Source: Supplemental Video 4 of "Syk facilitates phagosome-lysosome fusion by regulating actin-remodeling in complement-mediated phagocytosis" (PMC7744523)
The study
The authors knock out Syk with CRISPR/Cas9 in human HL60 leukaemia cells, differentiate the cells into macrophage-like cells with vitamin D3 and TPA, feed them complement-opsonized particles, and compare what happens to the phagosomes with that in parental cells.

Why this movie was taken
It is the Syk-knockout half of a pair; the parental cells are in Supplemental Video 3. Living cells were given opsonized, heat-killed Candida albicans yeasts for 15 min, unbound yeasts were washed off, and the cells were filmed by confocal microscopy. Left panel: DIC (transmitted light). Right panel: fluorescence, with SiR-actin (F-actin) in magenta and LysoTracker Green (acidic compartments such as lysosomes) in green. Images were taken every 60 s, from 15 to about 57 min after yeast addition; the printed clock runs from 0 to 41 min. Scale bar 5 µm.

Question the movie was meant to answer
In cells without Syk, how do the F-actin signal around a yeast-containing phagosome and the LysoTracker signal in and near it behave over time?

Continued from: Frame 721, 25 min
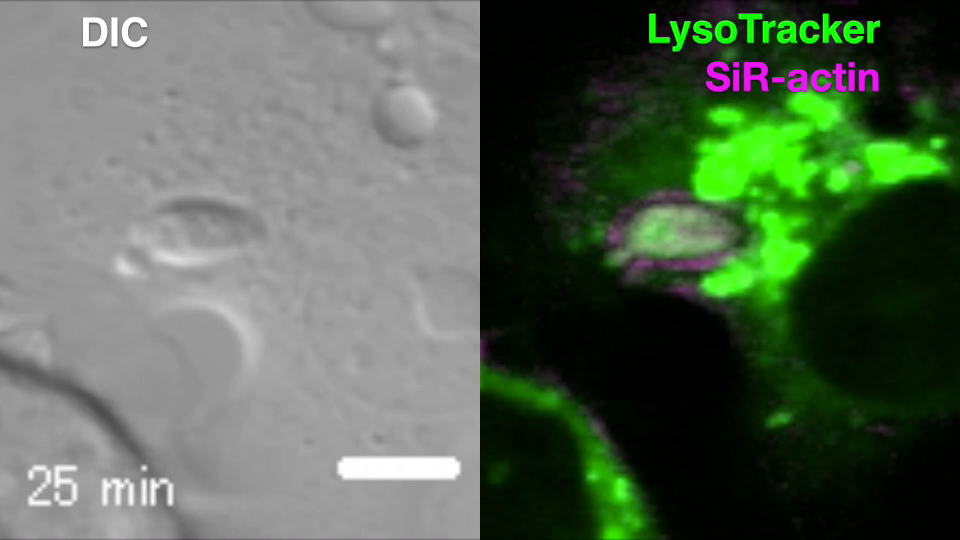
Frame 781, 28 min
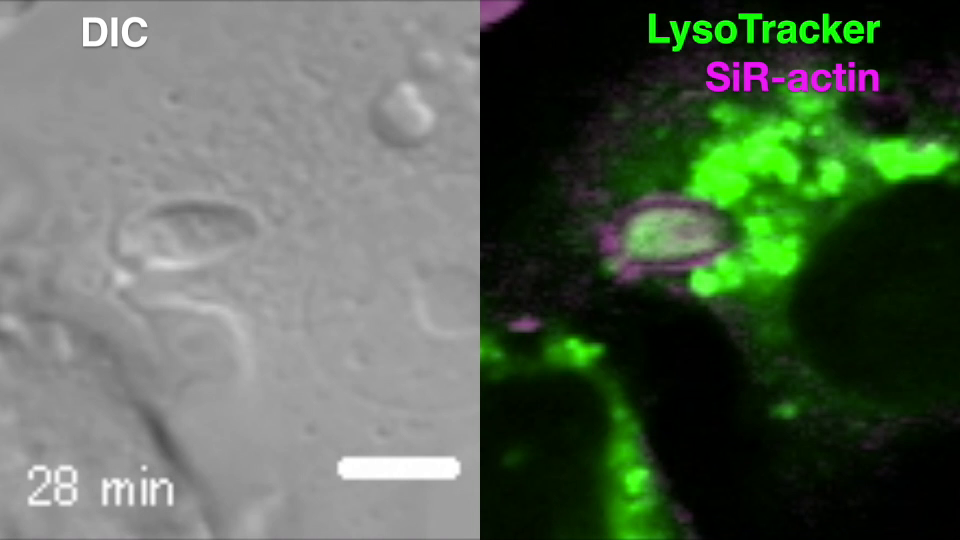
The phagosome is keeping, and may be completing, its regained F-actin coat. The SiR band still lies outside the dark, wall-like margin, now traces the upper side more continuously, and has thickened into small clumps around the bud pole by 28 min, while the lower band is no stronger. The DIC view of the yeast has shifted, so focus may have changed, but the coat's persistence makes a one-frame focus effect less likely. LysoTracker inside the yeast shows no gain and remains far dimmer than the lysosomes just outside the coat, so the lumen is probably still only weakly acidic, if at all.

The rounded lysosome mass under the yeast has resolved into two or three abutting vesicles, suggesting earlier clustering rather than fusion into one organelle, although sharper focus could also separate them.

The neighbouring cell is remodelling its edge: a small lobe at 27 min gives way to broad folds reaching into the gap by 28 min. A SiR spot just outside its lysosome band suggests local cortical actin, and lysosomes have gathered into a clump at the bend in that band.

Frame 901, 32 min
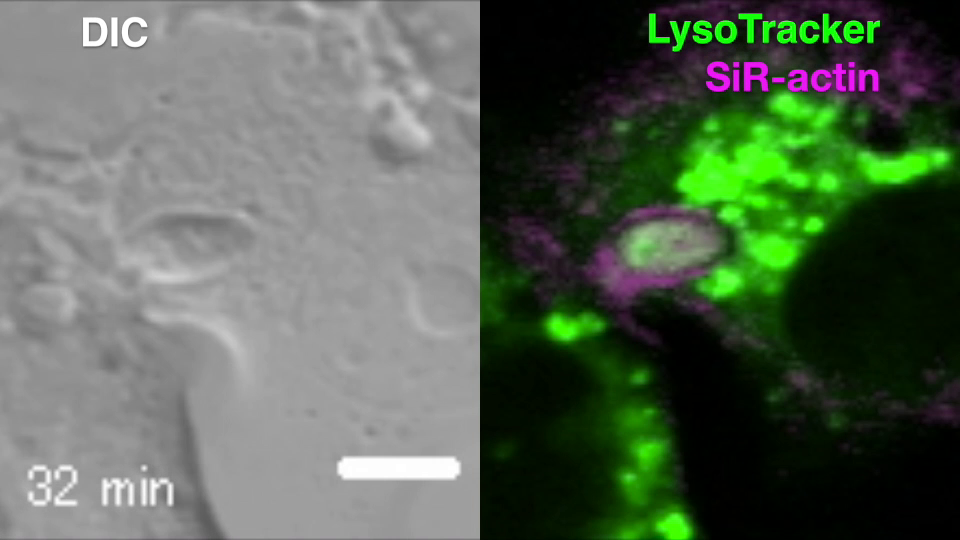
The phagosome's regained F-actin coat is now growing unevenly. The SiR band thickens along the yeast's lower side from 29 min, and the clumps at the bud pole merge into a wedge by 31–32 min, while the nucleus-facing end stays almost bare. Local actin assembly on the phagosome would explain this. However, the neighbouring cell's folds reach the bud pole at 29–30 min, and the wedge merges with a strand along the cell margin there, so ruffle or cortical actin of either cell may contribute. SiR has also risen in the outer cytoplasm, where DIC shows new folds, suggesting wider ruffling, a focal plane nearer the cortex, or further dye loading.

LysoTracker inside the yeast stays weak and, if anything, slightly lower, so the thicker coat surrounds a phagosome that has not matured visibly. The lysosome cluster at the nucleus-facing end has loosened into separate vesicles, and the group beneath has shrunk; none visibly fuses.

The neighbouring cell has advanced into the gap: its folds spread by 29–30 min, its border then steepens, and its lysosomes follow. Its SiR spot rounds up, then fades, as transient edge actin would.

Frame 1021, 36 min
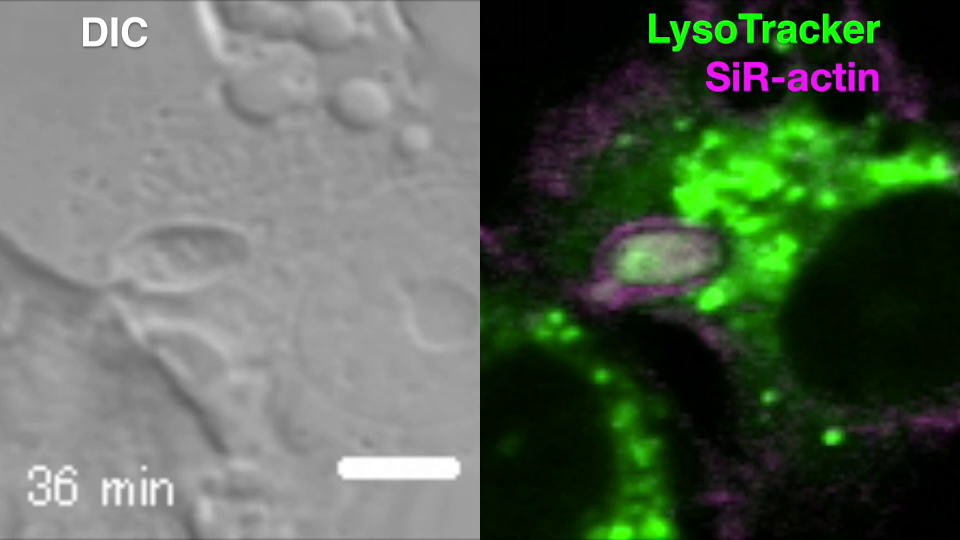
The phagosome is probably trimming and evening out its regained F-actin coat rather than shedding it. The wedge of SiR signal at the bud pole shrinks from 33 min, and the lower band thins, while by 36 min a slender rim encloses most of the yeast and faintly reaches its nucleus-facing end. A pale spot at the bud pole contains both dyes, probably the bud itself. LysoTracker inside the yeast remains weak and steady, so the coated phagosome still has not gained strong acidity. A lysosome by the lower rim lengthens alongside it, without visible fusion.

Beyond the lysosome cluster, a SiR patch peaks at 34 min and then fades, as smooth, round, dye-free bodies accumulate in DIC. They are probably fluid-filled macropinosomes formed by ruffling and not yet acidic, although surface blebs remain possible.

The neighbouring cell sends a fold across the gap at 34 min, and its border then slants. Its lysosome clump disperses.

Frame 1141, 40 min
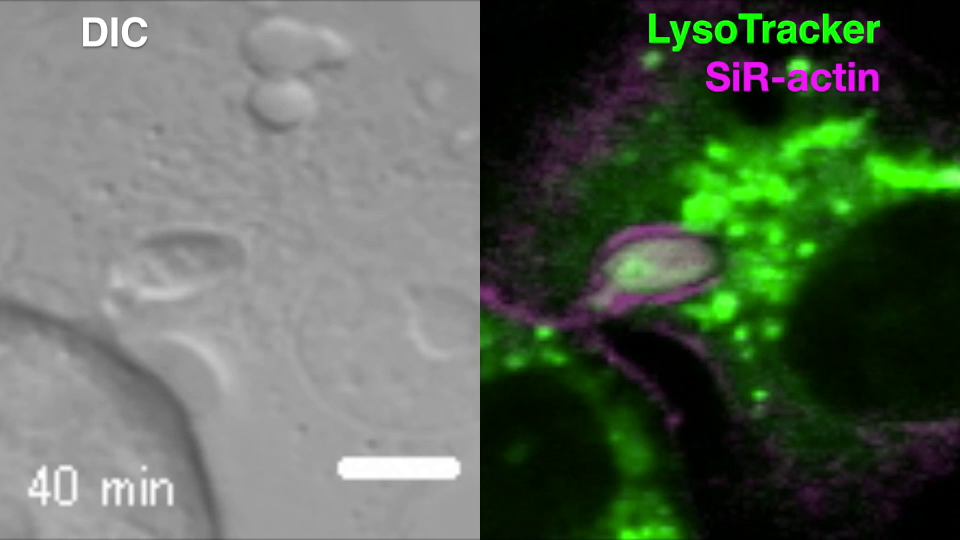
The phagosome keeps its regained F-actin coat and still shows no strong acidification. From 38 min the SiR rim is crisp and somewhat thicker along both long sides but weak at the nucleus-facing end. At the bud pole it tapers into a strand that follows the border where the two cells meet, so that pole probably lies against the cortex. An opening to the outside cannot be excluded there; an unsealed phagosome would also fail to acidify. LysoTracker inside the yeast stays weak even as the lysosome cluster loosens and vesicles spread under the nucleus-facing end; none visibly fuses.

The neighbouring cell stops ruffling: vigorous folds at 37 min give way to a smooth, rounded border by 39–40 min. A thin SiR line sharpens beside the gap, probably cortical actin, though sharper focus may contribute.

The round, dye-free bodies become fewer. At 40 min one is beaked where two had touched and another is smaller, which suggests macropinosomes merging and shrinking, and makes blebs less likely.

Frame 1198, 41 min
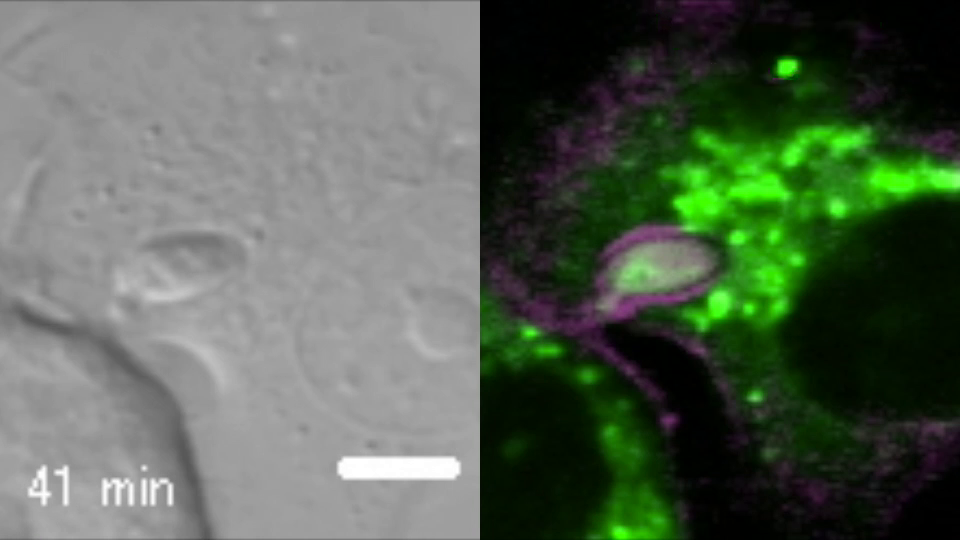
The phagosome finishes the movie still wearing its regained F-actin coat around a lumen that never became strongly acidic. The SiR rim remains along both long sides and weak at the nucleus-facing end, and LysoTracker inside is as weak as in the early minutes. In this Syk-knockout cell, actin was therefore lost and then probably rebuilt, and neither state brought the surge of LysoTracker that fills the parental yeast between about 13 and 20 min. That points to impaired phagosome-lysosome fusion or acidification without Syk.

The round, dye-free bodies vanish within this minute, leaving at most faint specks in DIC, and dim LysoTracker-stained cytoplasm fills the dark hole where one had lain. That supports fluid-filled vacuoles that rapidly emptied, perhaps by fusing with the plasma membrane, although they could have left the plane.

Lysosomes keep rearranging into short chains without visible fusion. The neighbouring cell's smooth border was only a pause: a new fold kinks its edge, and SiR beside the bud-pole strand broadens into a diffuse band, probably renewed ruffling.

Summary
Macrophages draw in complement-coated yeast through actin-linked receptors, mainly CR3, then usually strip actin from the phagosome as lysosomes fuse and V-ATPase acidifies it. In this Syk-knockout cell, an F-actin coat surrounded the yeast by 2–5 min, became lopsided at 6–7 min, thinned by 10 min and was nearly gone at 12–16 min. A faint outline returned from about 18 min, strengthened to 25–30 min, and persisted to 41 min with local thickening and trimming. LysoTracker signal inside the yeast stayed weak and flat throughout, far below the lysosomes pressed against it, so the phagosome probably never became strongly acidic. Lysosomes clustered, withdrew (about 16 min), returned (21 min) and finally loosened into smaller groups, and no fusion with the phagosome was resolved. A ruffle at the cell's edge probably formed a macropinosome at 12–15 min, which shrank but stayed free of LysoTracker. The neighbouring cell repeatedly ruffled and retracted and met the phagosome's bud pole from about 29 min, although the movie does not confirm its genotype. SiR signal inside the yeast is probably dye uptake by dead yeast.

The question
In this cell, phagosomal F-actin was present at 5 min, absent at 14 min, and back outside the yeast wall at 28 and 41 min, while LysoTracker inside the yeast did not rise at any of these times. The parental yeast (Supplemental Video 3) starts with a similar coat and the same weak LysoTracker signal. Its coat also thins at 10–14 min, but LysoTracker then climbs from about 13 min and matches the brightest lysosomes by 18–20 min, and most of the coat stays low afterwards. Without Syk, first actin clearance therefore looks near normal, but it is not lasting and acidification fails. The zymosan pair agrees: knockout phagosomes remain dark to LysoTracker to 75 min, while some parental ones fill or become ringed. Syk is also reported to be needed for maturation of yeast phagosomes in other macrophages (PMC5964189). Limits: one knockout and one parental cell, a clipped display, a rise in cortical SiR signal after 28 min, and one optical plane, which cannot prove sealing or fusion. An incompletely closed phagosome would also stay non-acidic.

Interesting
1. The phagosome lay bare of actin for about five minutes with lysosomes beside it, yet did not acidify; the coat then returned. The parental yeast brightened while part of its coat remained. Actin removal may thus be insufficient without Syk, with a docking or fusion step also impaired, and recoating could be actin "flashing", proposed to block fusion (PMC7946854). Confidence is moderate. Z-stacks with LifeAct and a phagosome-membrane marker, plus Arp2/3 inhibition timed to the recoating, would test whether actin is cause or consequence.

2. The phagosome moved away from the nucleus by roughly 2 µm between 14 and 41 min, its bud pole meeting the cortex and the neighbouring cell. Actin might pull or push it outward, or tether the bud, or the phagosome may never have closed there; cell-shape change could also do this. The shift is fairly clear, its cause is not. Tracking budded and unbudded yeasts with microtubule or actin inhibitors, and adding an outside-only yeast label, would help.

3. The bright LysoTracker-positive cluster shrank from about 22 µm² at 16 min to about 6 µm² at 41 min, without a matching gain in the yeast. Lysosomes may have scattered, fused or lost acidity; bleaching or focus could contribute. Confidence in the cause is low. LAMP1 imaging in three dimensions, a preloaded dextran and a ratiometric pH probe on the yeast would separate these.

